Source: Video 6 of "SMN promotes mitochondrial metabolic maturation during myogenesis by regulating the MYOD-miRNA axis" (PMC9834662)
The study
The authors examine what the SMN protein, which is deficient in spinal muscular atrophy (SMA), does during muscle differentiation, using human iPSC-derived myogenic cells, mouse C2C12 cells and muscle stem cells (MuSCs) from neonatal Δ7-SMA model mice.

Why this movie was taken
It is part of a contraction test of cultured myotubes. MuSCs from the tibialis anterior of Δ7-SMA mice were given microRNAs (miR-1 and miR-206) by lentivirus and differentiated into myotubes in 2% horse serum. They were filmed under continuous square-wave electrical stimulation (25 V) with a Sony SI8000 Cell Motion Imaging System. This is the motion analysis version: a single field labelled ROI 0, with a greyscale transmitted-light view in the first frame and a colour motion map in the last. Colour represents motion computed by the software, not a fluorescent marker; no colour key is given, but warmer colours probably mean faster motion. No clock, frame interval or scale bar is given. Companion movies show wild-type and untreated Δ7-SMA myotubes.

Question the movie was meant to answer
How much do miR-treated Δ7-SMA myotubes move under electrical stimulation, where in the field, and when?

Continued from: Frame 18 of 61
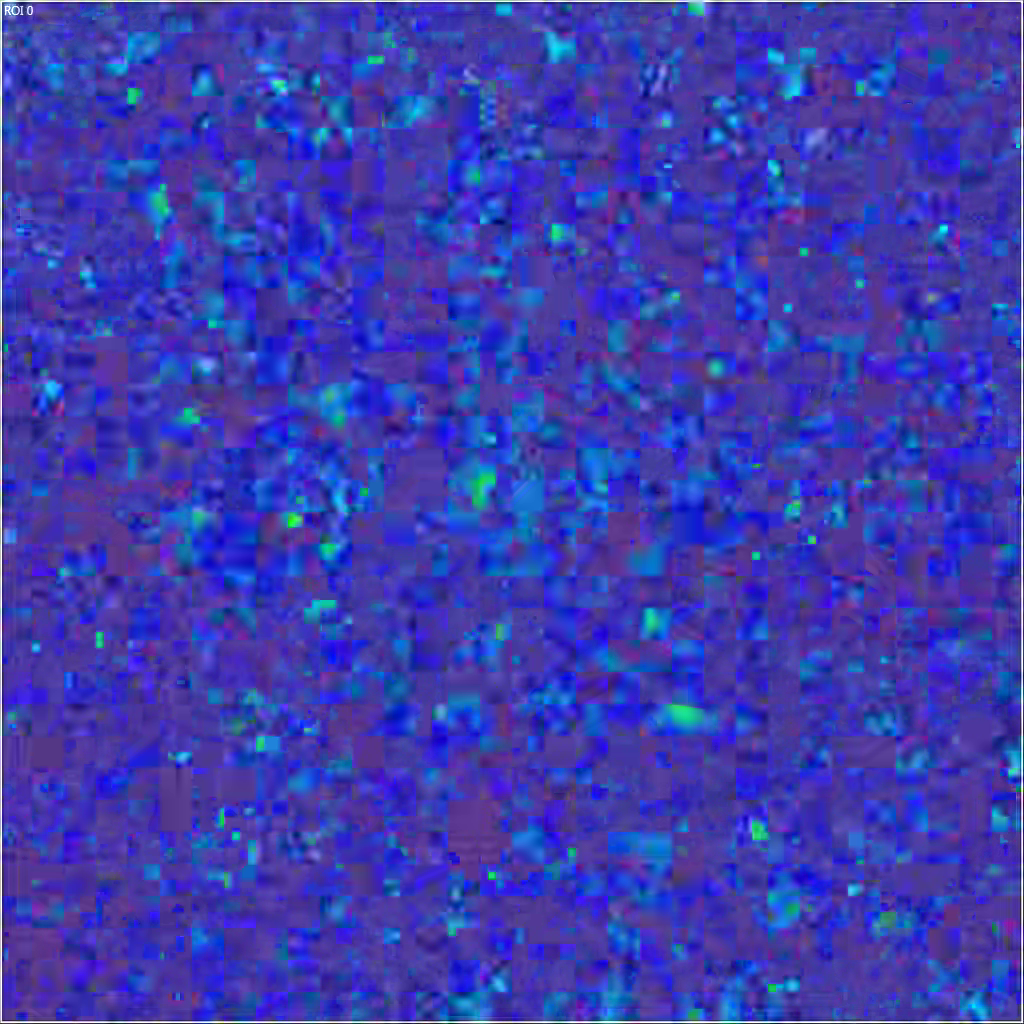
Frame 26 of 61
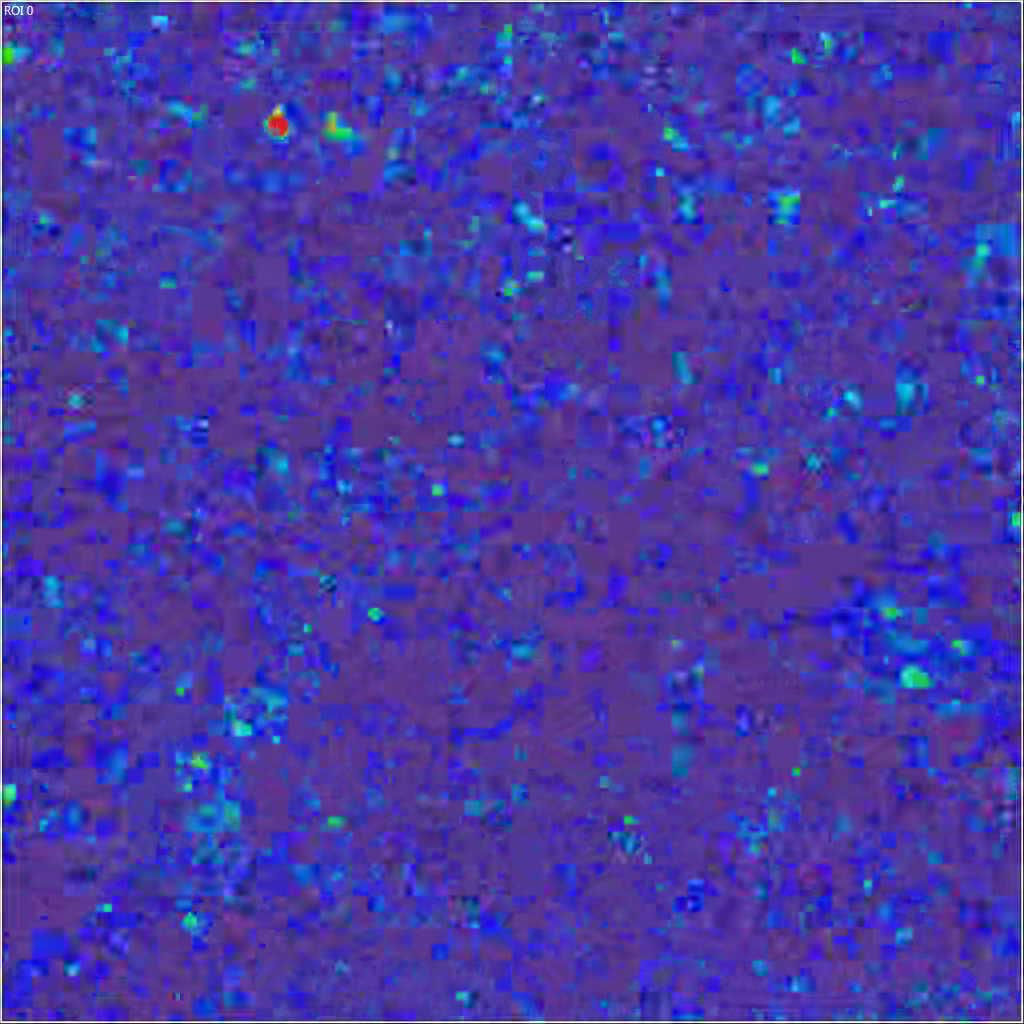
Two sets of myotubes now move separately. The central line contracts almost alone: fast motion runs along it at frame 19, has gone by frame 20, and returns slower and patchier along the same path at frame 22. This is the clearest fast-then-slow pair so far, as expected if calcium release is followed by SERCA-driven relaxation, though neither calcium nor direction is shown. The lower tube and the bundle beside the central line barely join, apart from diffuse slow motion around the lower tube at frame 20.

At frame 24 they take their turn. The bundle and the lower tube move along much of their length, fastest at their ends near one edge, while most of the central line stays at baseline. Tubes lying side by side therefore differ in when they respond, perhaps through different thresholds or recovery. These tubes last moved this strongly at frame 7, 17 frames earlier.

At frame 25 a broad corner region moves, strongest at the field edge and not tube-shaped. A cell sheet there is probably pulled by a clump or a tube outside the field. The same corner moved weakly at frame 9, 16 frames earlier, which hints at a shared pulse. By frame 26 the tubes are quiet.

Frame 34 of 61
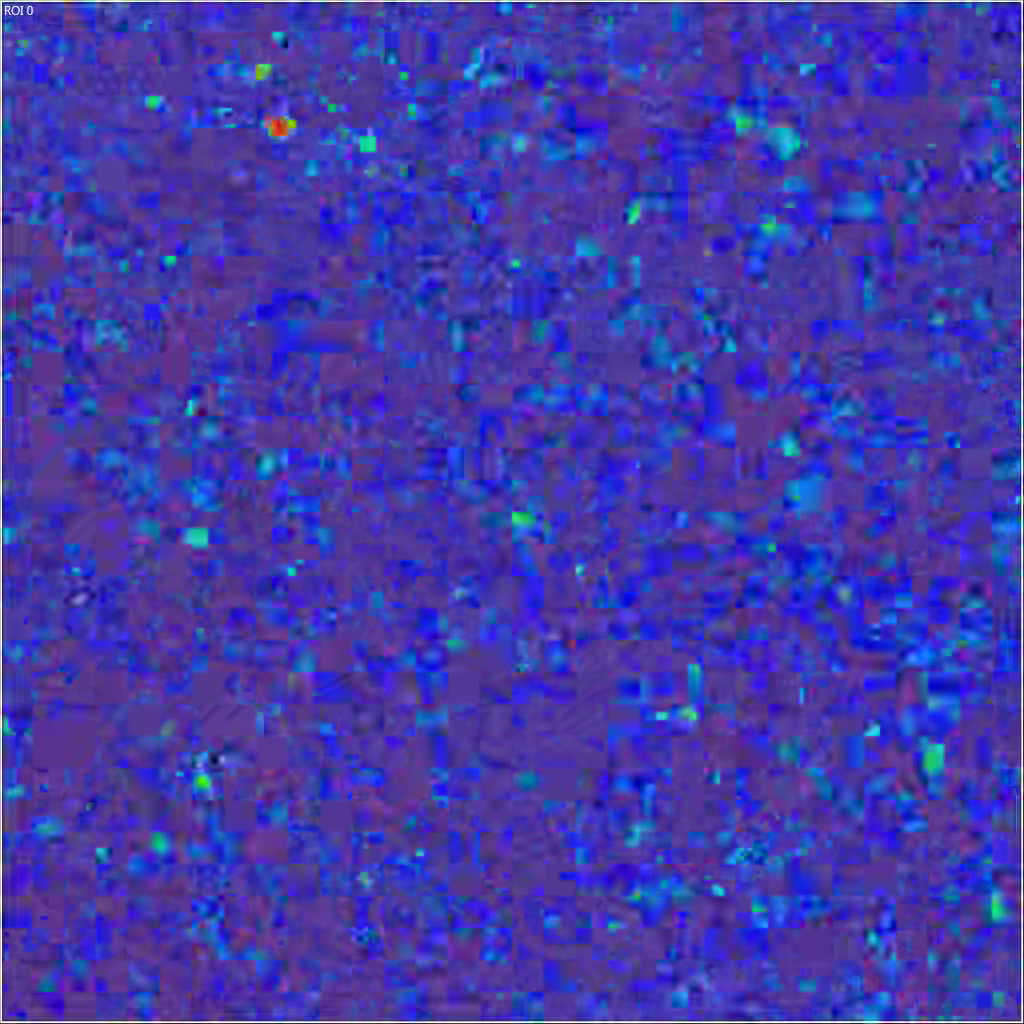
The myotubes move once more over a few stretches and then settle. After quiet at frame 27, slow motion begins at frame 28 at the end shared by the central line and its neighbouring bundle. Frame 29 shows faster motion there, with patches along the lower tube; the other end moves weakly and the rest stays almost still, perhaps because opposing pulls balance there or fewer sarcomeres are activated.

This resembles frame 12, 17 frames earlier, just as frame 24 followed frame 7 by 17. Two different movements recurring at the same spacing favour a shared pulse about every 16 to 17 frames, with more than one movement per cycle. Frame 29 comes five frames after the stronger burst at frame 24 and may be relaxation, as SERCA clears calcium. The wild-type companion map also shows a slower movement about five frames after each fast one, but speed alone cannot settle the phase.

The movement stops by frame 30, leaving weak, broken motion near the shared end at frames 31 and 33. By frame 34 the tubes are near baseline; a response around frames 40 to 41 would support this pacing.

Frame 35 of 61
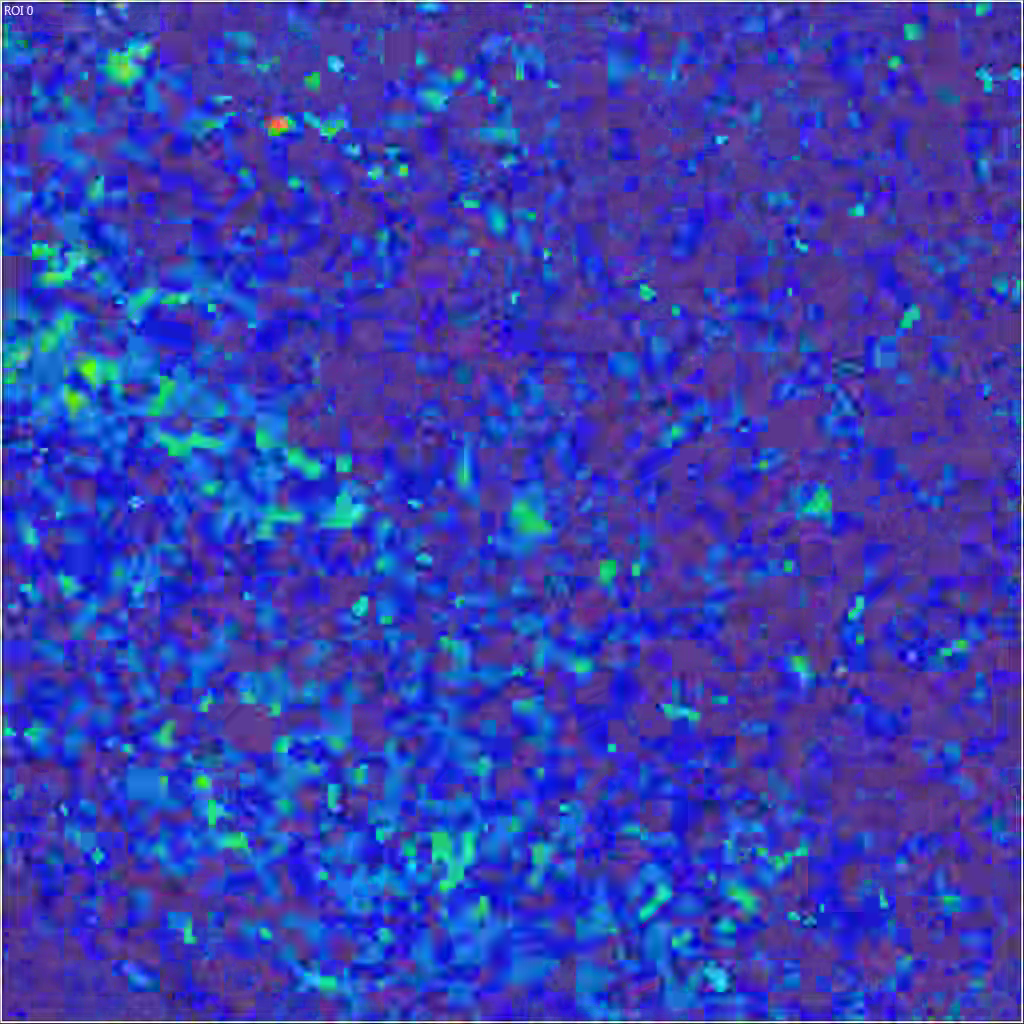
Part of the culture moves again, but probably without a full twitch: one frame step after near-baseline, slow motion spreads over one side and the lower region, while the opposite side stays mostly quiet. A loose chain of moderately moving patches runs inward from that side's edge along the bundle beside the central line. It fades around mid-field, so no tube moves along its whole length.

This may be late relaxation, with the tubes lengthening as SERCA clears calcium and adhesions carry neighbouring cells along. A weak contraction limited to one end, from patchy excitation or calcium release, could look the same.

The diffuse motion resembles frames 3 and 20, which lie 17 and 15 frames apart from each other and from this one. That spacing suggests a regular part of each pulse cycle, although it crosses tubes and the layer between them, so a passive sheet shift or compression artefact remains possible. A tube-aligned response near frames 40 to 41 is still the test of pacing.

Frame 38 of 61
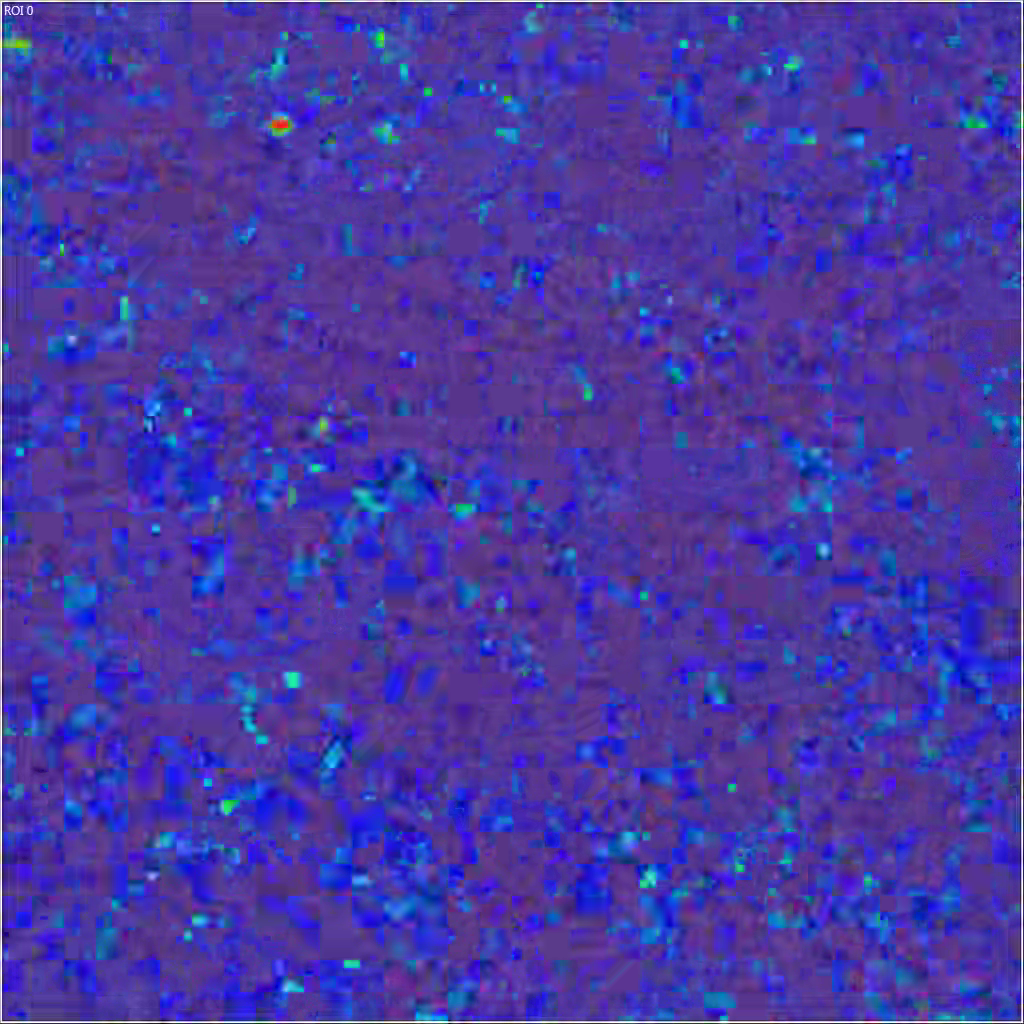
The myotubes move for about three frames and then fall quiet together, so frame 35 was the start of a wider event and not a twitch limited to one end. At frame 36 the diffuse motion narrows onto the tubes: moderate patches appear along the bundle beside the central line, at the end the two share, and along part of the lower tube. At frame 37 both ends of these central tubes move while most of the length between is still, as opposing displacements of a shortening or lengthening tube could produce. This pattern makes a passive sheet shift less likely.

The moderate speed and longer duration fit slow relaxation, with SERCA clearing calcium and elastic recoil following, better than the abrupt bursts. However, a weak, staggered contraction remains possible, and neither calcium nor pulses are shown. By frame 38 the tubes are near baseline. This movement comes 15 to 17 frames after the diffuse motion at frame 20, so it fits the spacing of the earlier responses; a response near frames 40 to 41 would strengthen that.

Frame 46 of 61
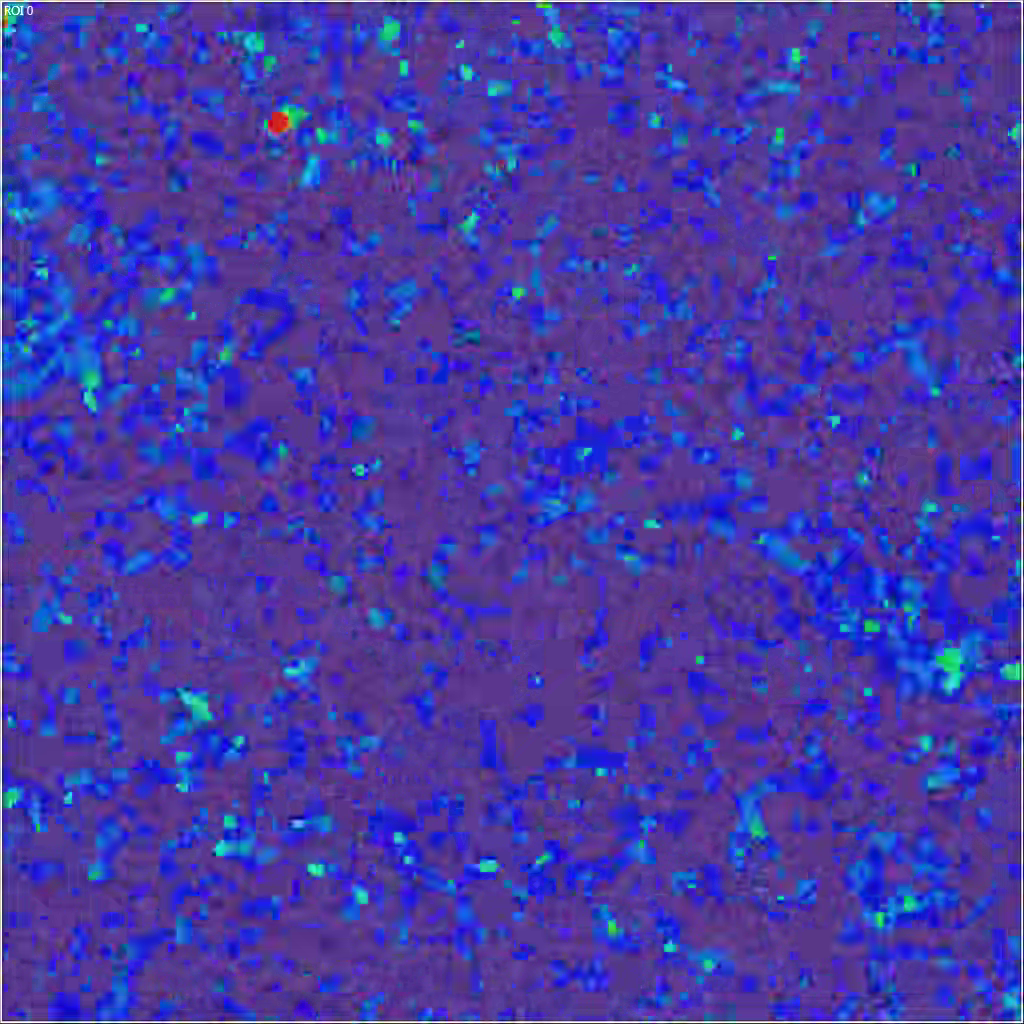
The myotubes respond at frames 39 to 40 and again at frame 45. At frame 39 the lower tube, the bundle beside the central line and the end they share with it move in segments; at frame 40 motion shifts to both ends of the central tubes, then stops by frame 41. At frame 45 the tubes move together again, fastest along the lower tube's half nearer the field edge and at the adjacent shared end. The lower tube outpaces the central line here but barely joined it at frame 19, so its excitation or calcium release probably varies.

The first response falls where predicted, about 16 frames after frame 24, and frame 45 follows frame 29 by 16. The pattern of two movements about five frames apart, first at frames 7 and 12, has therefore come round three times. The later one may be relaxation, as SERCA clears calcium, although at frame 45 the lower tube moves faster than at frame 39, so a second contraction is possible.

The slow, diffuse motion at frame 43 could be relaxation after frame 40 or a weak start to the next movement. By frame 46 only a small area at the shared end still moves, perhaps as it settles.

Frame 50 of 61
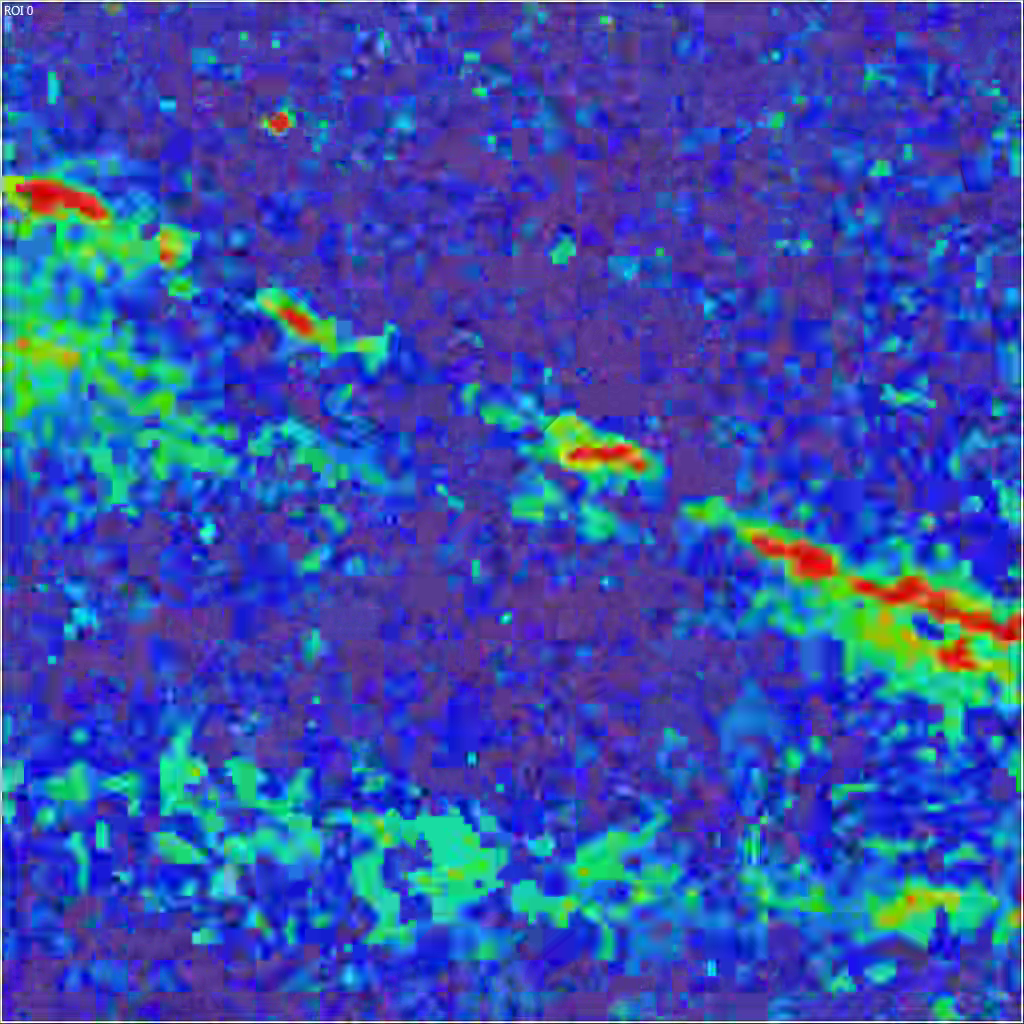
The myotubes contract again from rest, with the central line back in the lead. Residual motion at its end fades by frame 48, and the culture stays near baseline through frame 49. Fast motion then appears within one frame step in four stretches of that line, while broader, slower motion follows the lower tube. This abrupt start fits a shared pulse opening RyR1 through Cav1.1, then myosin shortening the tubes, although shortening itself is not resolved. It could instead be a sudden return: in a companion recording of this same field, the tube ends sit slightly displaced for about three frames and snap back near this time.

The fast stretches and the slower zone over the neighbouring bundle resemble those at frame 7. Fixed differences in attachment or sarcomere content probably set where the tubes move, with nearby cells dragged along.

The central line has moved along its whole length only at frames 7, 19, 22 and 50, with no even spacing, so it does not follow every turn of the 16-to-17-frame cycle seen in the bundle and lower tube. Its threshold may be higher, or its fastest phase may often fall between sampled frames. Untreated tubes must be compared before crediting the microRNAs.

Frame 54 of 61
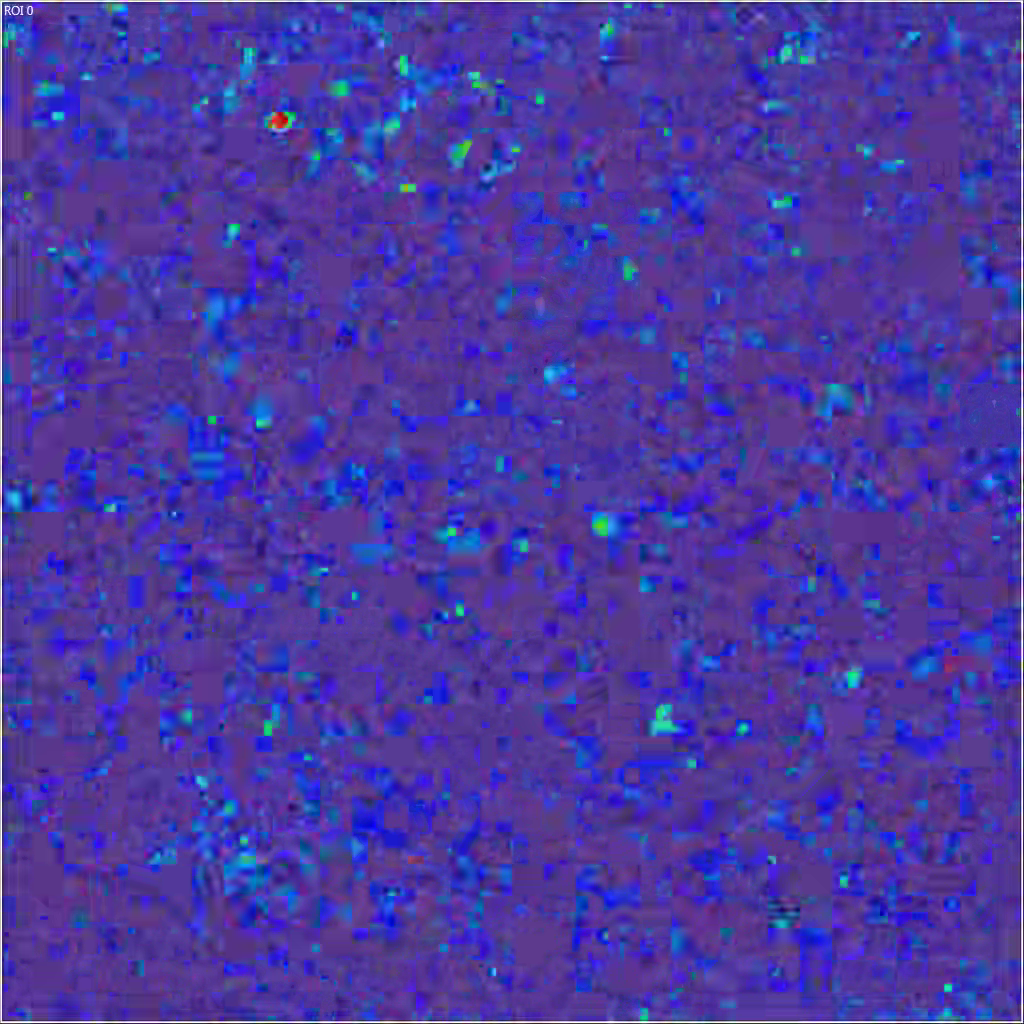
A second set of myotubes probably twitches three frames after the burst at frame 50, so this culture is not working as a single unit. After that burst the tubes fall quiet, apart from diffuse slow motion at frame 51 and weak movement along the lower tube and the bundle beside the central line at frame 52. At frame 53, fast motion runs along that bundle, at the end it shares with the central line and along much of the lower tube. All of it stops by frame 54.

Relaxation would normally retrace the same tubes more slowly, as frame 22 suggested after frame 19. Here the lower tube moves more than twice as fast on the map's scale as at frame 50, and the bundle takes the lead while the central line mostly drops out. That fits fresh calcium release in tubes with a different threshold or recovery. The bundle and lower tube also moved without the central line at frame 24, so the division between the two sets is repeatable. Fast recoil sampled at its peak remains possible.

